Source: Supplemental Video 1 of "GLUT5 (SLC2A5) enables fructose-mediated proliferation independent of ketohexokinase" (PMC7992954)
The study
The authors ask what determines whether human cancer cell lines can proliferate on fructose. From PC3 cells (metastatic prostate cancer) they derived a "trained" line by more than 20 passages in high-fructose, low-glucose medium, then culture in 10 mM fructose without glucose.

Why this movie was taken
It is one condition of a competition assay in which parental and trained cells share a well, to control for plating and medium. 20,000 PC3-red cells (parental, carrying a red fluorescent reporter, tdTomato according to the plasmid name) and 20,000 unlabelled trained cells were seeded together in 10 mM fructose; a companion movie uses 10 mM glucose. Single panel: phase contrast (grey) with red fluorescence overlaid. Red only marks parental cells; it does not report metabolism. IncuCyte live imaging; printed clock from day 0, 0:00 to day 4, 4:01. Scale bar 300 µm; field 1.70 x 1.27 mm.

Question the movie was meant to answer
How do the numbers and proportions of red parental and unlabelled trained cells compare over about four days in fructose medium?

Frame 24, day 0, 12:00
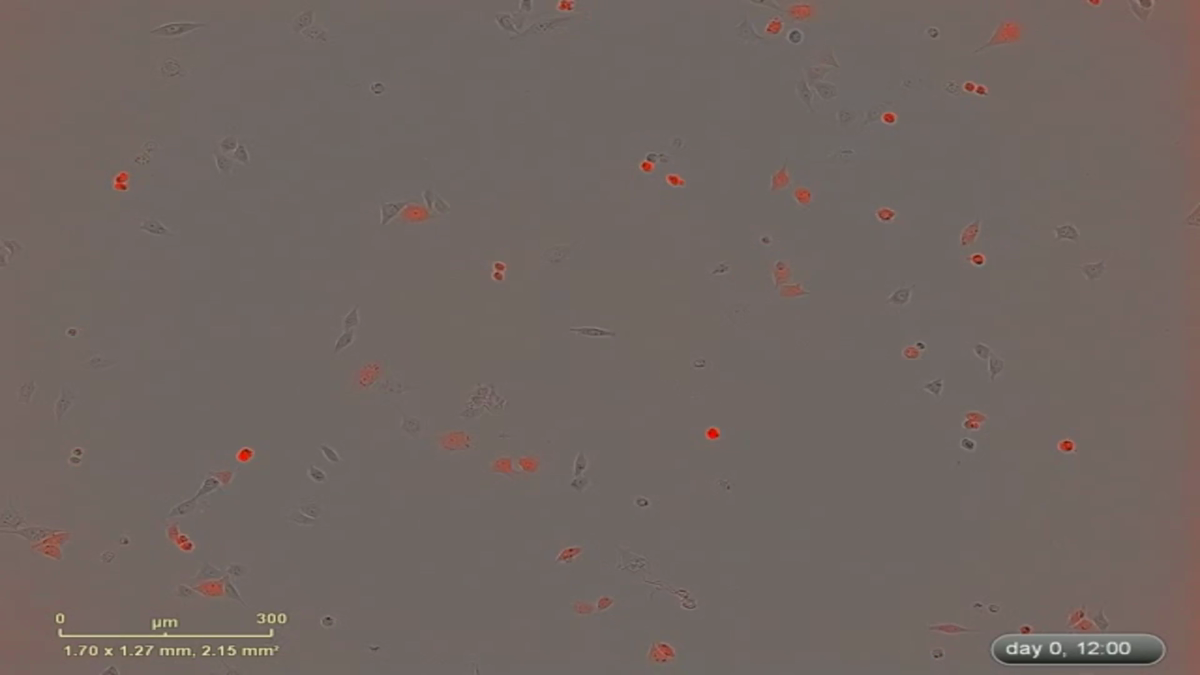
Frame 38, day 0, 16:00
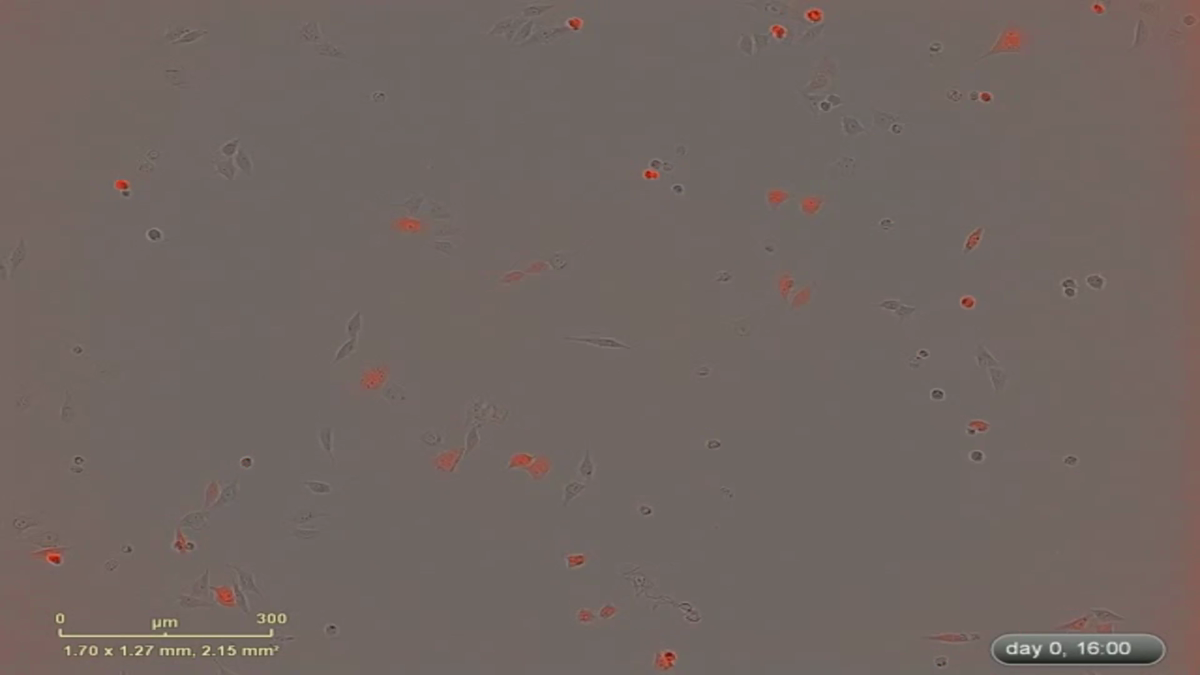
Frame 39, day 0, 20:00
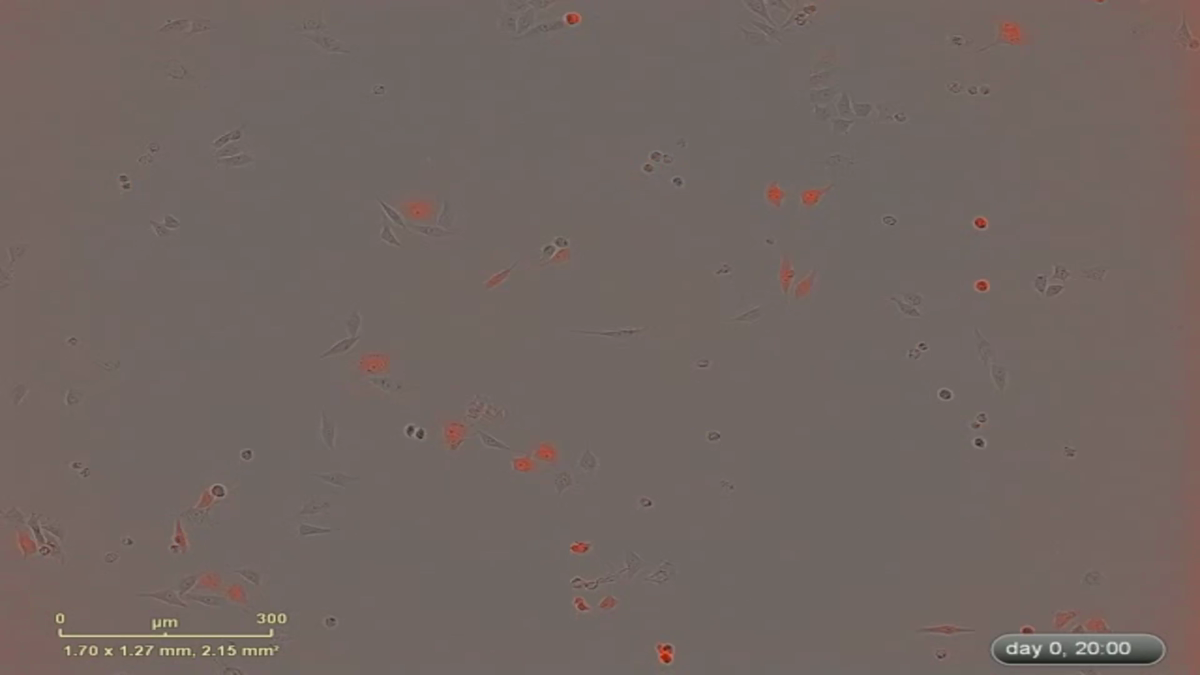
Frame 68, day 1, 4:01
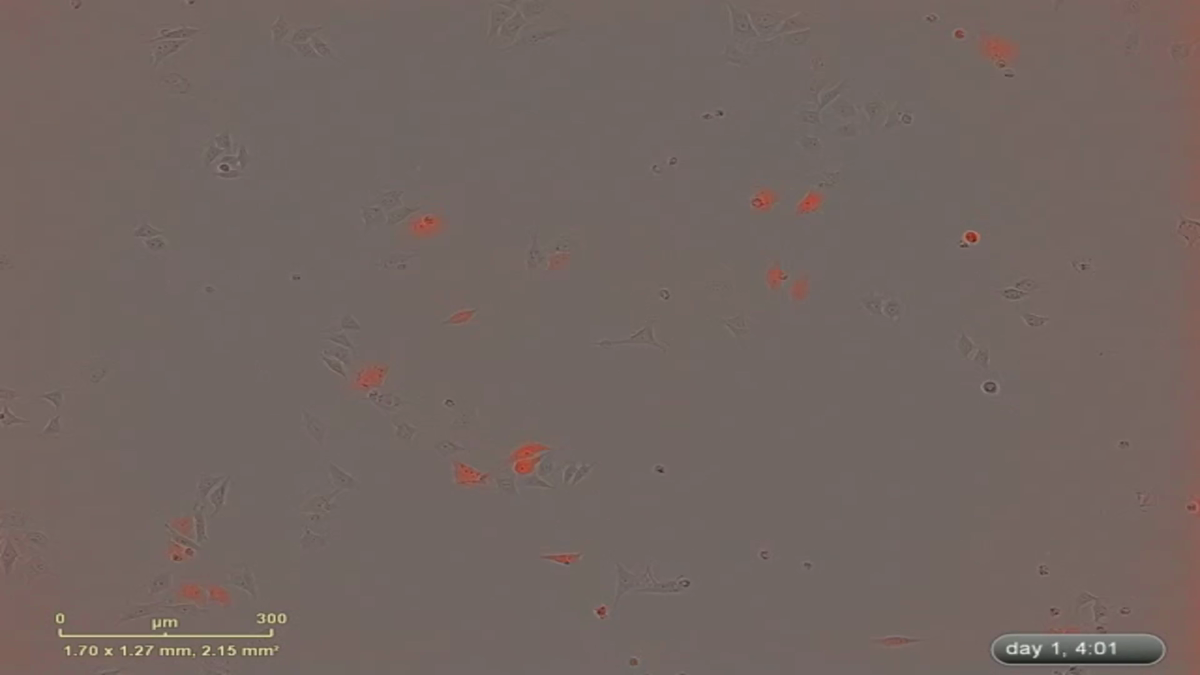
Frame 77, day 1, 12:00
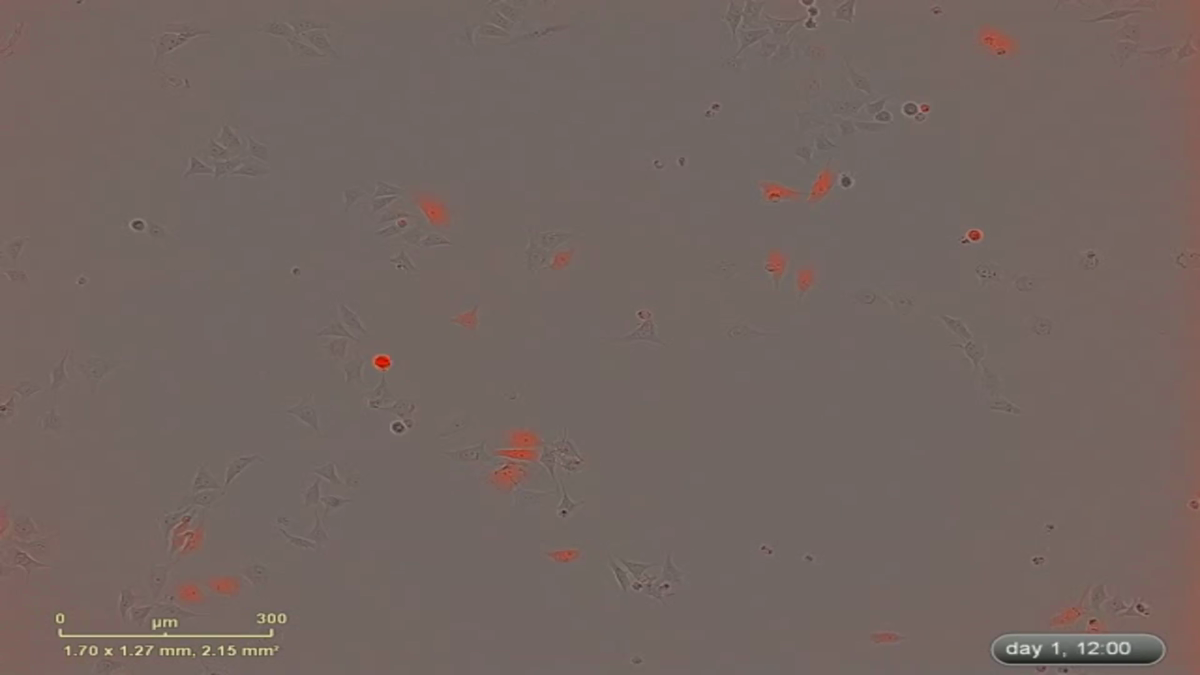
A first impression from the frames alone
Two parental sisters divide once on day 0, then both stay undivided for about three days or more. The doublet opens into two spread labelled cells by 16:00, and both can be followed as probable single tracks. One barely moves from day 1 and remains a single, dim cell at day 4, 4:01. The other, touching trained cells, stays single until about day 3, 20:00 to day 4, 0:00, when two or three adjoining cells appear. Other parental families double several times in the same period. Matching long arrest in sisters suggests a state inherited from the mother, such as low sugar-handling capacity, high p21 or small reserves. Early contact with trained cells did not quickly restart the second sister.

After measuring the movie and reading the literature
Two starved sister cells stall for three days
In one pair of sister cancer cells kept on fructose, which this cell line can hardly use, both sisters went more than three days without dividing, but one grew about twice as much as the other and then divided, so they shared a delay rather than a single state.

What could not be tested comes first. There are only two proven sister pairs in the fructose movie, no cell-cycle reporter and no refeeding, so the proposed inherited state is untested.

The observation itself holds, for one pair. An isolated red parental cell divided by 12:00 on day 0. Sister A was a single cell at every later time point, at least 88 hours. Sister B was single through day 3, 20:00 and divided by day 4, 0:00, after about 80-88 hours. Time points are mostly four hours apart, but both cells stayed well apart from other red cells, and their one large joint step was a stage shift. Whether B made two or three products is unresolved.

How unusual is it? Of 14 other parental cells followed by eye, 8 divided again between about day 1, 12:00 and day 2, 20:00, 3 rounded up for many hours and were lost, 2 stayed alive and undivided to the end, and 1 was ambiguous. The pair is in the tail of a common delay. With 2 of 14 in that tail, a matching sister would arise by chance about one time in seven, and this pair was picked because it matched. But more than half of the others resumed well before these sisters, so a shared cause is not excluded.

The sisters were not in one state. B held 0.7-1 times the red of A on early day 1, about twice as much at day 2, 0:00 and again at day 3, 4:01, and 2.6 times just before dividing. The ratio dipped to 1.44 in between, and A also rose late. B touched trained cells throughout and A did not until late; one pair cannot separate contact from chance.

Some likeness between sisters is probable: the second proven pair rounded up within four hours and was lost, and two daughters in glucose divided in one four-hour window. In glucose red cells multiply, though one of the two founders checked was slow.

The source paper shows the population stall (Fig. 1a; Fig. 2d, f), not the sisters. The principle is known: cells without glucose finish dividing and their daughters often stop, according to the mother's history (PMC10359942); PC3 sisters can stop together (PMC8703172); sister intervals correlate (PMC6299096). The p53-p21 route should not operate in PC3.

Verdict: a real example of a known kind. What is left as new is one pair alike in delay and unlike in growth.

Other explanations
1. State inherited from the mother (about 25%; can act together with the best explanation). For: both sisters in a tail reached by 2 of 14 others; the second proven pair (lower left, born day 0, about 20:00) rounded up within 4 h of each other and both were lost; two touching pairs of unproven kinship divided within about 16 h of each other. Against: 1 selected pair, unequal growth and outcome. Inherited p21 through p53 is unlikely, since PC3 lacks functional p53 (PMC8703172).
2. Swapped identity, or a missed division with a lost daughter (about 3%). Against: isolation, short steps, no new red debris beside A. Gaps of 4 h prevent full exclusion.
3. Contact with trained cells helped B grow and divide (about 10%). For: B in contact from day 0 and divided; A isolated until about day 3, and A's red content rose only late, when trained cells had come close. Against: B waited about 80 h in contact, and the cell near x565, y555 ended surrounded without dividing. n = 1 pair.
4. Label or light damage (about 5%). Against: the same label multiplies in glucose; the light dose in the two movies is not known to be equal.

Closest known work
Nearest: PMC10359942 (opened). RPE1 cells without glucose finish the current division, then 65% of daughters (7% in control) enter quiescence, depending on the mother's stage, through p53-p21. Same: one division, then stalled daughters. Differs: p53-competent RPE1, 48 h followed, no fructose.
PMC8703172 (opened): PC3 daughters after mitosis; about 20% spontaneous G0; 30% of pairs asynchronous by 1-6 h; dormancy signals raise joint G0 entry. Same: cell line and joint stalling. Differs: full serum, no sugar limit.
PMC6299096 (opened): sister interdivision correlation 0.73, 80 pairs, colon cancer. Differs: line and medium.
PMC9822260 (not opened; abstract): inherited factors and interdivision correlations.
Left as new: only one PC3 example in fructose, with unequal growth between sisters. Checks found no paper on sister fate in fructose.

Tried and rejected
Identity swap: not supported by tracking or by stage-shift measurement. Background drift as the cause of unequal red: rejected. Steady divergence of the sisters: rejected, the ratio fell from 2.43 to 1.44 between day 2, 12:00 and 20:00. Long delay unique to this family: rejected, 2 of 14 others. My first count of nine cells left out faster families; the lower-left upper pair and the central trio were added. Sister statistics: not possible with 2 proven pairs. Fixed-threshold areas depend on brightness, and the relative outline merged the touching sisters at day 0, 16:00, so the fixed circle was added. Glucose counts after day 3, 12:00 are unusable because of compression.

